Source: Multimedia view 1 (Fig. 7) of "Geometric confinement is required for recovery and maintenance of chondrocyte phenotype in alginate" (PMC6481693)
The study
The authors seed human chondrocytes (cartilage cells) in two alginate gels of the same chemistry. Quiescent alginate is gelled without shear, around the cells; fluid alginate is gelled under shear into small gel fragments, and the cells are mixed in afterwards. They compare the cells and the materials.

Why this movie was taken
It is one of a pair, one per gel, used to assess how far each gel holds cells in place. From file order this is probably the fluid gel, but no label in the frames confirms it. Cells were seeded at 1 million per ml, probably passaged primary human articular chondrocytes. Single panel, greyscale, no fluorescent marker described; Cell-iQ imaging system, one frame every 5 min. The printed clock runs from 3 h 50 min to 16 h 10 min. The caption mentions coloured circles for tracking; none are evident in the first and last frames. No scale bar. The dark area at the top of the first frame is not identified.

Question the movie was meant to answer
Do the chondrocytes change position within the gel over these hours, and if so, how and by how much?

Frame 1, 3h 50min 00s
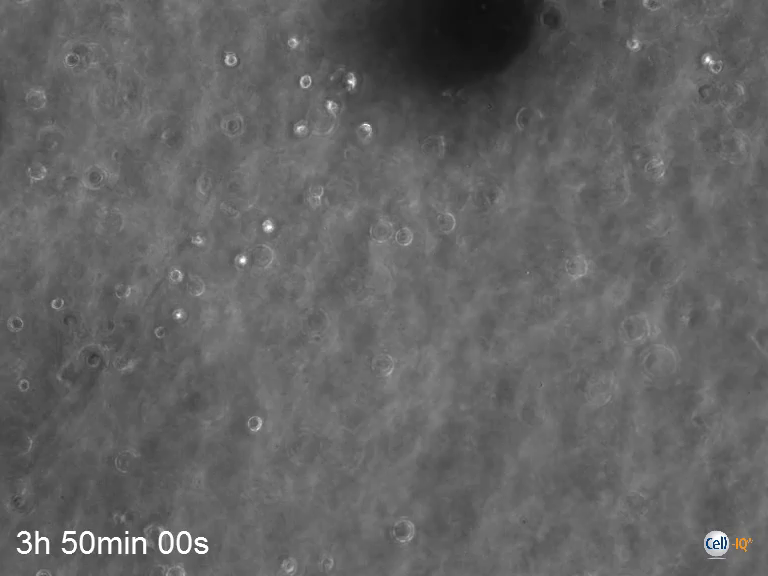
Chondrocytes are suspended here in alginate, a seaweed polysaccharide cross-linked into a gel, usually by calcium. Unmodified alginate offers mammalian cells no integrin-binding sites, and they have no enzyme to digest it. In other alginate cultures, chondrocytes therefore stay round, a shape that favours the cartilage phenotype over the spread, fibroblast-like form they adopt on plastic. A continuous gel should cage each cell. A fluid gel is packed from small fragments that can yield and rearrange, so cells between them might settle, be carried along by the matrix or push their way through. The movie tests how firmly the cells are held. Movement shared by neighbours would point to the gel or the stage, while independent paths would suggest local yielding or active migration.

At nearly four hours, the chondrocytes are rounded and mostly single, with a few close neighbours, and I see no clear spreading or long protrusions. They lie at several depths: some are compact and sharply refractile, others are broad, faint rings that are probably out of focus, so ring size is not a measure of cell size. The mottled matrix between them fits a heterogeneous gel but does not prove it is the fluid one. The large dark body is unidentified, perhaps a bubble or dense clump. One frame cannot show movement or viability.

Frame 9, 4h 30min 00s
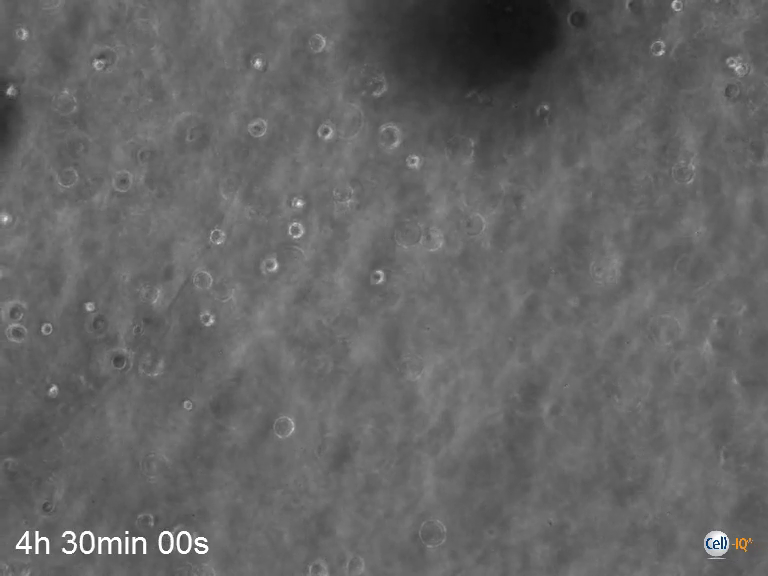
Two kinds of motion separate here. Most chondrocytes, out-of-focus ones included, shift together with the dark body, steadily and by roughly one to two cell diameters in 40 min. That shared drift could be slow creep of the gel or the stage moving, and reveals little about how well cells are held.

A few cells break away. Some in the group beside the dark body regroup; two then seem to travel several diameters past neighbours that keep their spacing, fastest after about 4 h 15 min, and a small cell elsewhere follows a similar course. Identities across the larger jumps are inferred. These cells stay round without visible protrusions, and several diameters in ten minutes is much faster than chondrocytes usually crawl, so they are probably carried passively through yielding paths or fluid between gel fragments. The roughly shared heading fits local flow or a tilted descent. Selective slippage favours a fluid gel. Many cells also change focus together, so sinking cannot be distinguished from focal drift.

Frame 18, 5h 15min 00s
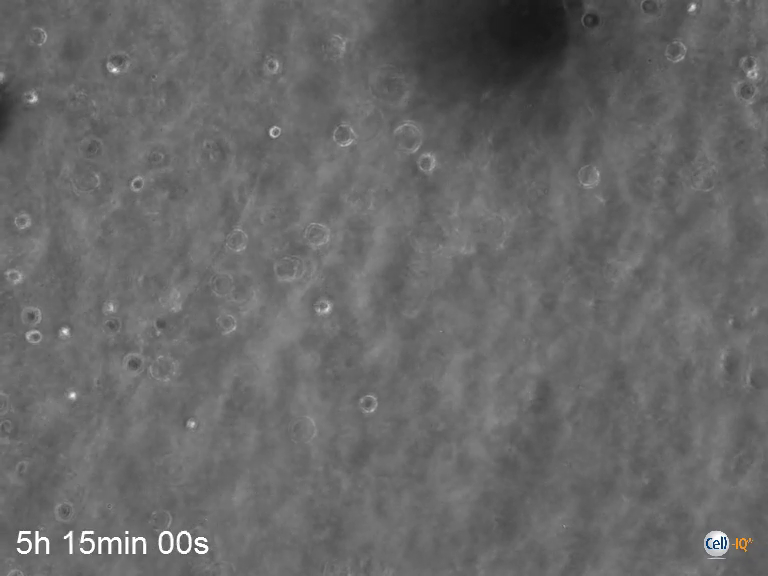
The gel still holds most chondrocytes but lets a few slip, and at least one of those is now caught again. One isolated cell slides away from the dark body at a fairly steady pace, covering about seven diameters in 30 min. It stops near 5 h and then moves only with the shared drift, as if lodged in matrix. Another leaves the edge of the dark body for a few diameters and slows near 5 h 10 min. A small refractile cell passes a larger neighbour that stays in place and is still advancing at 5 h 15 min.

All three remain rounded, without visible protrusions, and head broadly the same way. That strengthens the case for passive transport through soft paths between fragments; probably local stress falls below the gel's yield point, or the path narrows, where a cell halts.

The remaining cells keep their spacing while drifting together by about one diameter. Their changing rings mostly suggest focal drift, so depth movement stays unresolved.

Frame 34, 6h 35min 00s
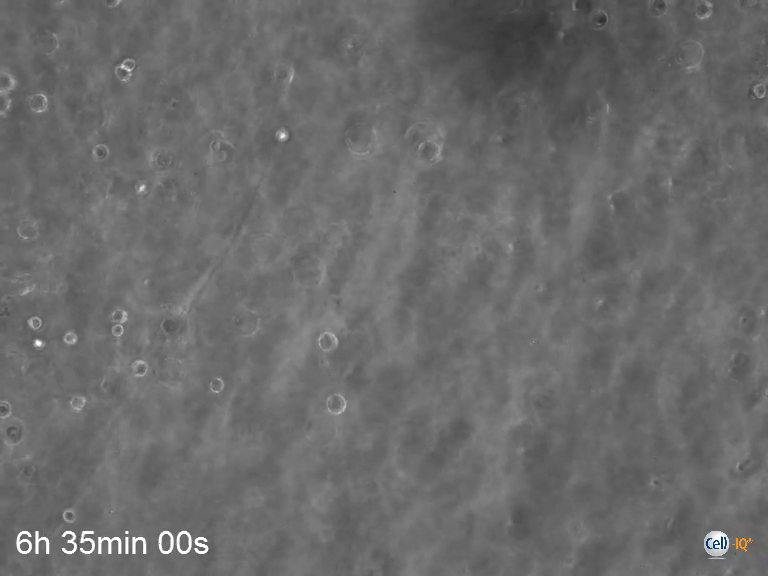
The gel still holds most chondrocytes, but cells it has already released start moving back. The shared drift has slowed to roughly two thirds of a diameter in 80 min, somewhat less near the long streak, so independent paths stand out. The refractile cell that was advancing at 5 h 15 min goes about two diameters further from the dark body and stops near 5 h 55 min. The cell that had lodged beyond it comes loose after 5 h 40 min and shifts sideways by about two diameters. Two others reverse: the small cell that had slid away returns about three of its own diameters, decelerating, and the cell that had left the edge of the dark body travels back past its start, fading as it goes.

A steady flow or a tilted descent cannot explain reversals in two cells far apart. Both head toward the side of the dark body, whose shadow begins to shrink, so fluid or fragments may be drawn back there; that is a guess. The cells stay round, but these slower speeds no longer exclude active migration.

The long streak, faint since the start, sharpens beside one cell, which suits a gel seam better than a protrusion. Near the dark body, two cells come to overlap, perhaps at different depths.

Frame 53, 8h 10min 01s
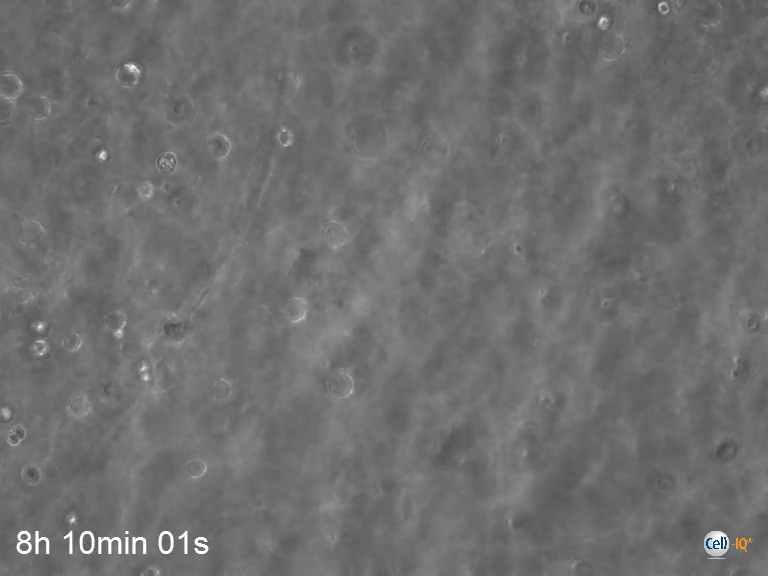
The gel still holds most chondrocytes and mainly releases the same few again. With shared drift under half a diameter, the refractile cell that had stopped near 5 h 55 min starts moving after 6 h 50 min and creeps about two and a half diameters past fixed neighbours, still going at 8 h 10 min. Its neighbour, already released twice, jumps nearly one diameter between 7 h 20 and 7 h 40 min, then stops. The cell returning toward the dark body probably covers two to three diameters in steps. Cells that move repeatedly while others never do suggest soft pockets or open paths between fragments, though an active subset of cells is possible; no protrusion shows.

All three head partly toward the dark body, which shrinks from sight by 7 h 40 min while nearby cells stay put. A dissolving bubble drawing matrix inward is possible, but only a guess.

Two round cells come into view abruptly, one between 6 h 45 and 6 h 50 min and one near 7 h 55 min, without a visible approach and while neighbours keep their focus. They probably moved in depth, so slips need not lie in the image plane.

One ringed cell brightens and shows two lobes by 7 h 55 min. Division is possible, but a cell pair coming into focus would look similar. The long streak persists in place.

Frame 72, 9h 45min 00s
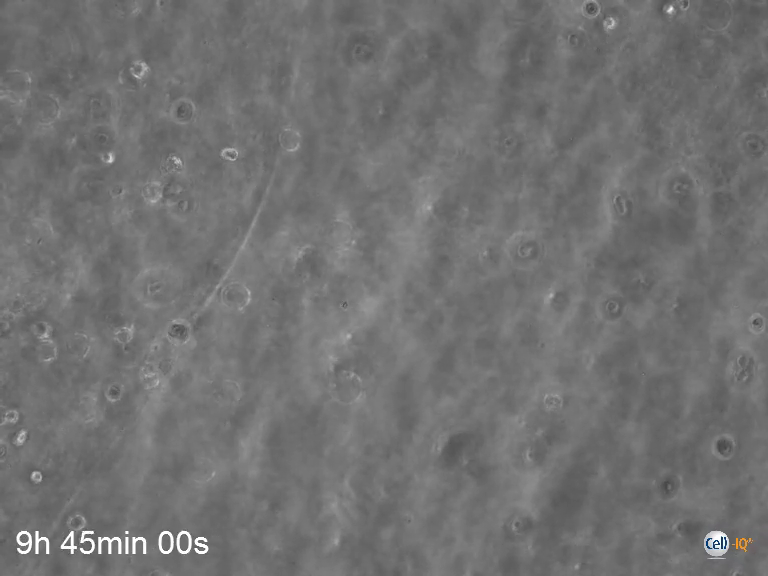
The gel still traps most chondrocytes: neighbours keep their spacing and share a drift of under half a diameter in 95 min. The clear exception is the round cell already creeping at 8 h 10 min, which goes sideways by another two and a half diameters at a fairly steady pace, dimming near 8 h 40 min (its identity there is inferred), then halts beside the long streak by 9 h 15 min and stays for at least 30 min. If the streak is a denser gel seam, it could be what stops the cell, though depth is uncertain. The cell shows no protrusion; slow passive slippage seems likelier, but crawling remains possible. This path is not toward the vanished dark body, which weakens my bubble guess.

The streak, now sharper, runs from near one cell to another about nine diameters away. That length still favours a seam or fibre over a cell process.

Near its far end, one ringed cell shows a waist by 8 h 30 min and a clear dumbbell by 8 h 45 min; its lobes then overlap, leaving a small oval by 9 h 45 min. A division furrow could begin this way, but the lost waist fits a cell pair turning in its pocket better. More cells sharpen in the region farther from the streak, probably through focal drift rather than arrival.

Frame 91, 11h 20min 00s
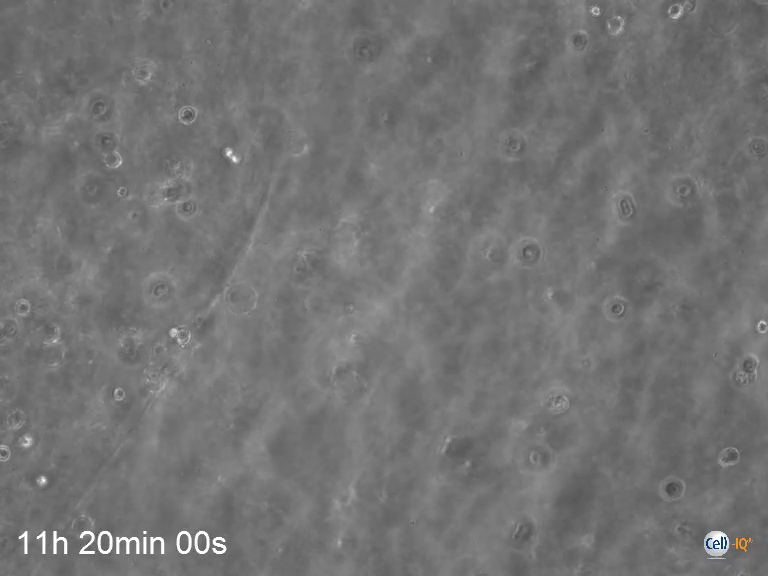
The gel holds every chondrocyte I can follow through this interval. Neighbours keep their spacing while sharing a drift of about a quarter of a diameter in 95 min, and I see no multi-diameter slip. The cell that stopped beside the streak stays there. Probably the easiest paths have closed, or local stresses have relaxed below the yield point, but earlier releases were intermittent, so this may be a pause.

The streak now continues past the cell that seemed to mark its end, a different cell that has stayed put throughout. Its far portion sharpens as the opposite end blurs, as expected of a tilted gel seam or fibre entering focus at another depth, which further weakens the protrusion idea.

A bright bead becomes visible against that streak-end cell by about 10 h 45 min while the cell's ring narrows; the bead could be a bleb, debris or a small neighbour. The small oval again shows two lobes by about 10 h 25 min, and these brighten into adjoining spots. Its return to a dumbbell supports a pair turning in place. Other trapped cells also pass from a wide, dark-centred ring through a narrower ring to a bright spot as the focus drifts, so narrowing or brightening alone is no sign of shrinkage or death.

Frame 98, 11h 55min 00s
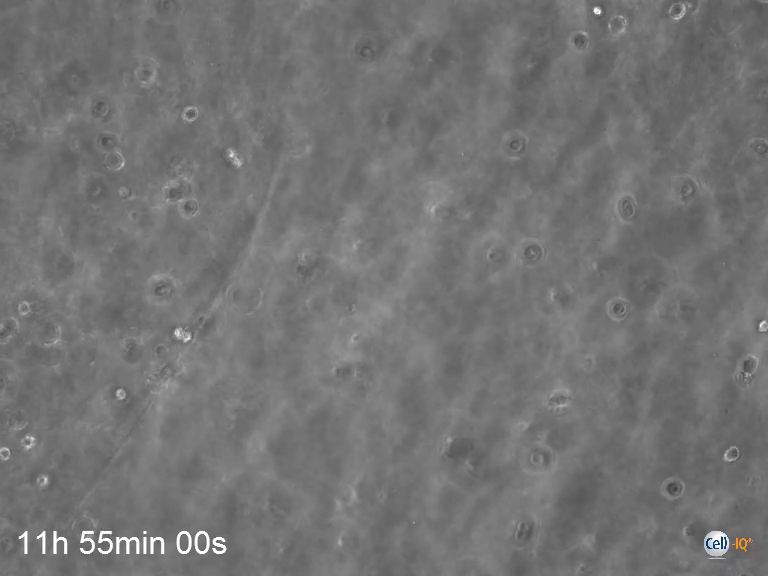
The gel again holds every chondrocyte I can follow: neighbours keep their spacing and share a drift of only about a tenth of a diameter in 35 min, extending the pause in slippage to more than two hours.

What changes is the cells themselves. The chondrocyte at the streak's end, not the one that travelled to the streak and halted, keeps its ringed outline, with the bead against it, until about 11 h 40 min. Within some 5 min the ring breaks into a cluster of bright lobes. Focal drift alone is unlikely to do this so fast, because adjacent cells change much less. The cell may be blebbing, or cell and bead may be a pair turning against each other; death or division is possible, and there is no viability marker to choose between them.

A separate cell, far from the streak, also loses its round outline and becomes a flatter, granular patch, while the turning pair of bright spots dims and becomes irregular. Refocusing or rotation could account for both. Such changes in shape should not be counted as migration.

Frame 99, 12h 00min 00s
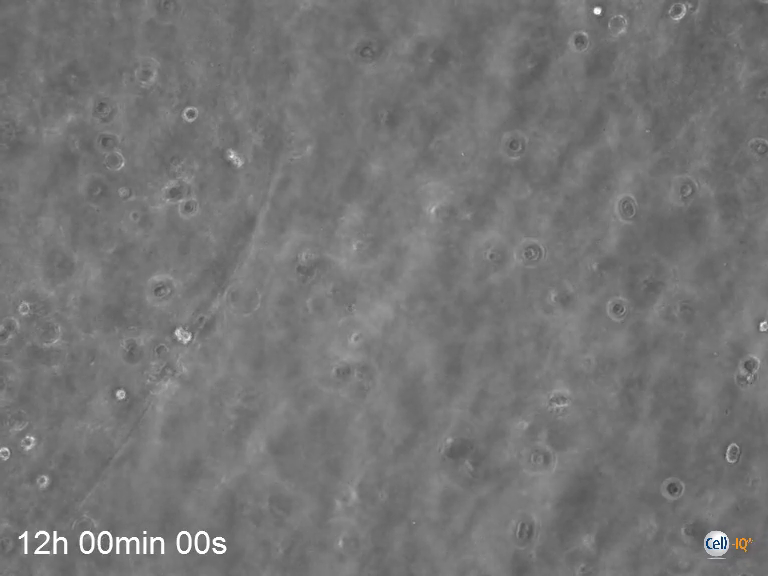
The gel keeps every chondrocyte I can follow in place over these 5 min. Neighbours hold their spacing with no multi-diameter slip, so the pause in slippage continues, though so short an interval adds little weight.

The chondrocyte at the streak's end remains lobed. Its bright lobes draw into a slightly more compact cluster without leaving the spot, and the ringed outline has not returned. Lobes that reshape within minutes fit blebbing, or a cell and its bead turning into line with each other. No two smooth, separate daughters have emerged, which gives division no support so far, but one interval cannot exclude it. The paired bright spots on the same side of the field remain irregular and stationary.

Far from the streak, one refractile oval cell swings its long axis upright with hardly any displacement. It may be turning within its pocket of gel or changing shape; either way, this is not migration.

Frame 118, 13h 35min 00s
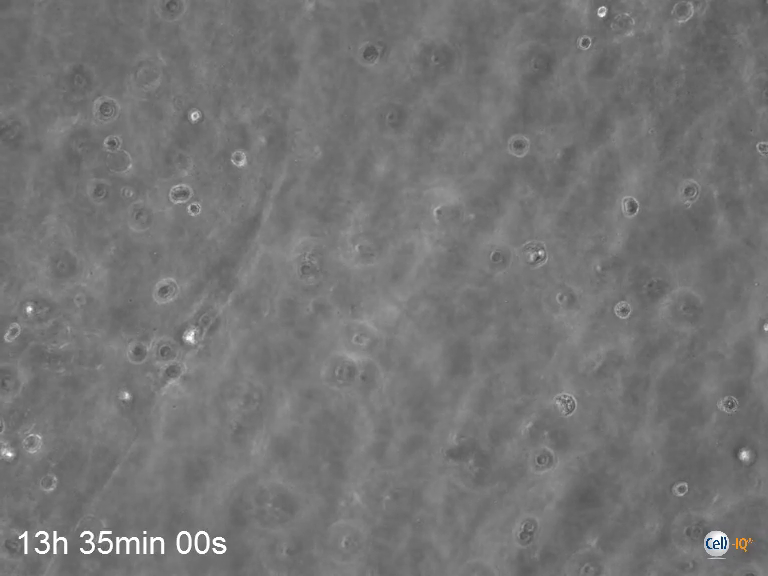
The gel yields again locally, ending the pause: far from the streak, two touching bodies stay put until about 12 h 50 min, turn until they overlap as one ring near 13 h 05 min, then travel roughly two diameters by 13 h 35 min. Neighbours share only about a quarter-diameter drift in another direction, so stage movement cannot explain the path. Turning before moving fits passive release when fragments around the cells rearrange; active motility remains possible, since the rim looks uneven from about 13 h 25 min, though no long protrusion shows.

The chondrocyte at the streak's end stays trapped but does not simply collapse. Its lobes round up into a single ringed body from about 12 h 10 to 12 h 40 min, which then becomes a bright, angular spot by 12 h 55 min. The returning ring weakens the case for death and suits a cell and its bead turning into line; no separate daughters appear.

The paired bright spots become one small ringed cell by 13 h 20 min, as if now seen end-on, and the flattened granular cell regains a round outline, so neither need be dying. A second large, ringed cell turns granular after noon and fills with bright lobes by 13 h 35 min, while its neighbours keep smooth rings; this probably reflects a real change inside the cell.

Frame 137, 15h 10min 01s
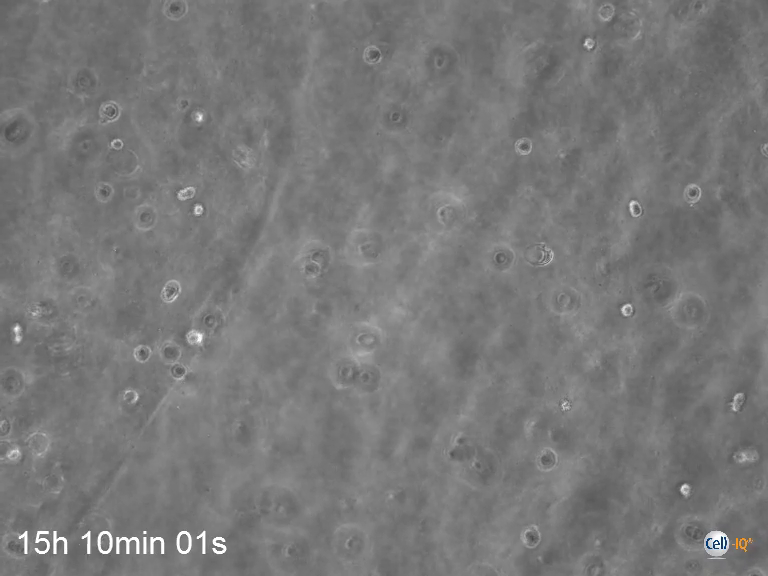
The gel again keeps every chondrocyte I can follow near its place: neighbours share about a quarter-diameter drift in 95 min, with no further multi-diameter slip. The cell released after 12 h 50 min stops and stays within about half a diameter, so this release was self-limiting, probably because fragments jam again. It now bears small knobs on one side until about 14 h 25 min, then elongates and tilts; blebbing or failed attempts to crawl would fit.

On the opposite side of the field, beyond the streak, an oval chondrocyte forms a waist after 14 h 05 min and becomes two touching round bodies by 14 h 20 min, similar in size by 14 h 45 min. That fits a division furrow, though a turning pair is not excluded.

Far from the streak, the granular chondrocyte draws its contents to one side, then contracts by about a quarter in width between 14 h 15 and 14 h 20 min while neighbours hardly change. It stays granular, then becomes a compact bright body by 15 h 10 min. So abrupt a contraction is not focal drift; shrinkage in a dying cell is plausible but unproven.

Many other cells become smaller and brighter together, probably through focal drift. The streak-end cell stays trapped and by 14 h 25 min shows a ring beside a brighter lobe, again as if two bodies lay together.

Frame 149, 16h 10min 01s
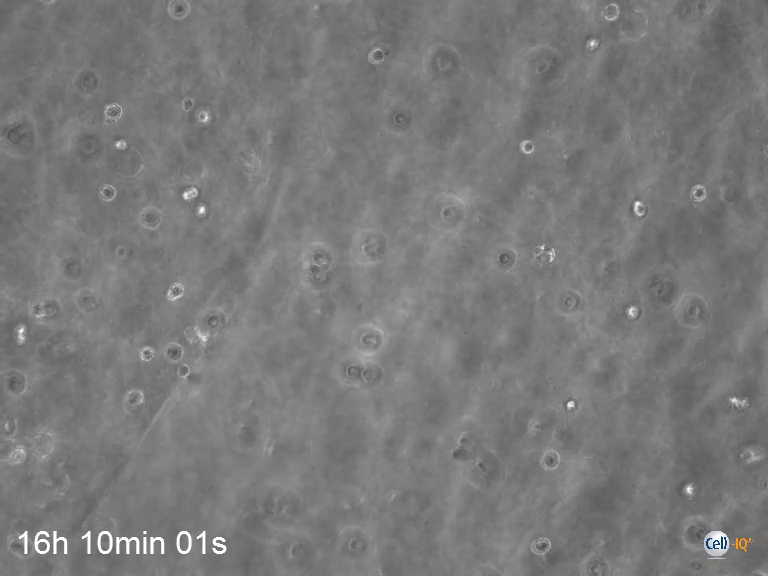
The gel holds every chondrocyte I can follow through the last hour: neighbours keep their spacing, share a drift of about a fifth of a diameter, and make no multi-diameter slip. Across the movie, retention is therefore strong but imperfect, with brief local releases and recapture, probably where fragments yield and jam again. Active crawling is not excluded for the slower paths.

Several trapped cells still change shape. The elongated chondrocyte, the last one to have slipped, swings sideways by 15 h 20 min, tilts back and forth, then becomes spiky and lobed without leaving its pocket. Blebbing is plausible, but failed attempts to crawl could look similar. The large ringed cell replaces its one-sided bright arcs with scattered spots inside a smaller outline; this resembles the granular cell before it contracted, and that cell is now a compact bright body. The streak-end body spreads into a faint, ragged patch by 16 h 10 min. Other cells also broaden and fade after their bright phase as focus passes them, so this is weak evidence of fragmentation. The two touching bodies beyond the streak stay together and have not parted, so division remains likely but unproven.

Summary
The alginate acts as a soft trap: it probably offers chondrocytes little to grip, holds most in place and occasionally yields locally. In the first 40 min, neighbours shared a drift of one to two diameters, while a few round cells slid several diameters past them; one then covered about seven in 30 min before stopping near 5 h. Slower slips followed, mostly by the same few cells: two reversed after 5 h 15 min, others were released again, and one halted beside a long streak, probably a gel seam, by 9 h 15 min. Two cells appeared abruptly, probably from another depth. I could follow no further slips until about 12 h 50 min, when two touching bodies turned and moved roughly two diameters; none followed after 13 h 35 min. Fragments probably yielded and jammed again, in line with other fluid gels, which are solid-like at rest and yield as particles squeeze past each other (PMC11468753). Active crawling remains possible for slow paths. Trapped cells also turned, formed lobes or contracted, but without a viability marker their fate is unknown.

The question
Partly answered. Yes, some chondrocytes change position, but most stay near their neighbours. The clearest displacements were about two to seven diameters, mostly between 4 h 15 min and 9 h 15 min, plus one ending at 13 h 35 min. Following many cell-like features over 20-min steps, a shift of more than about 0.4 diameter against neighbours occurred in 12 of 660 steps before 5 h 15 min, 20 of 1,972 up to about 9 h 45 min and 2 of 2,314 later; the fastest slips are undercounted. The same measurement in the paired movie of the other gel found none in 2,960. That supports this being the fluid gel and argues that the slips come from the material, although one field per gel cannot exclude other local causes. Fast slips look passive, while slow ones could be crawling. Depth motion and micrometre distances remain unresolved.

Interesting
First, slips became slower and rarer with time, and the same cells moved repeatedly, two reversing toward the side of a dark body that later vanished. The gel may rebuild contacts between fragments, or an initial disturbance, perhaps a bubble, may fade. I am fairly sure of the trend, unsure of the cause. Embed beads or fixed cells as passive tracers, measure yield stress over the same hours, and test myosin inhibition on live cells.

Second, trapped cells turn and reshape in their pockets. One two-lobed cell went from dumbbell to oval and back between 8 h 30 and 10 h 35 min, as a turning pair would; stem cells in sliding hydrogels are reported to tumble in place (PMC12509915). An oval cell formed a waist and became two bodies between 14 h 05 and 14 h 20 min, which fits division. A granular cell contracted abruptly at 14 h 20 min, which fits death. Focal drift mimics narrowing and brightening in many other cells, including much of the change in the streak-end cell. Use z-stacks, a nuclear label, annexin V and a membrane-impermeant dye.

Third, one cell stopped beside the long streak, which is faint from the start and clear by 6 h 35 min. A denser seam could arrest cells; with one example, confidence is low. Label the alginate fluorescently and compare stopping sites with gel density in three dimensions.

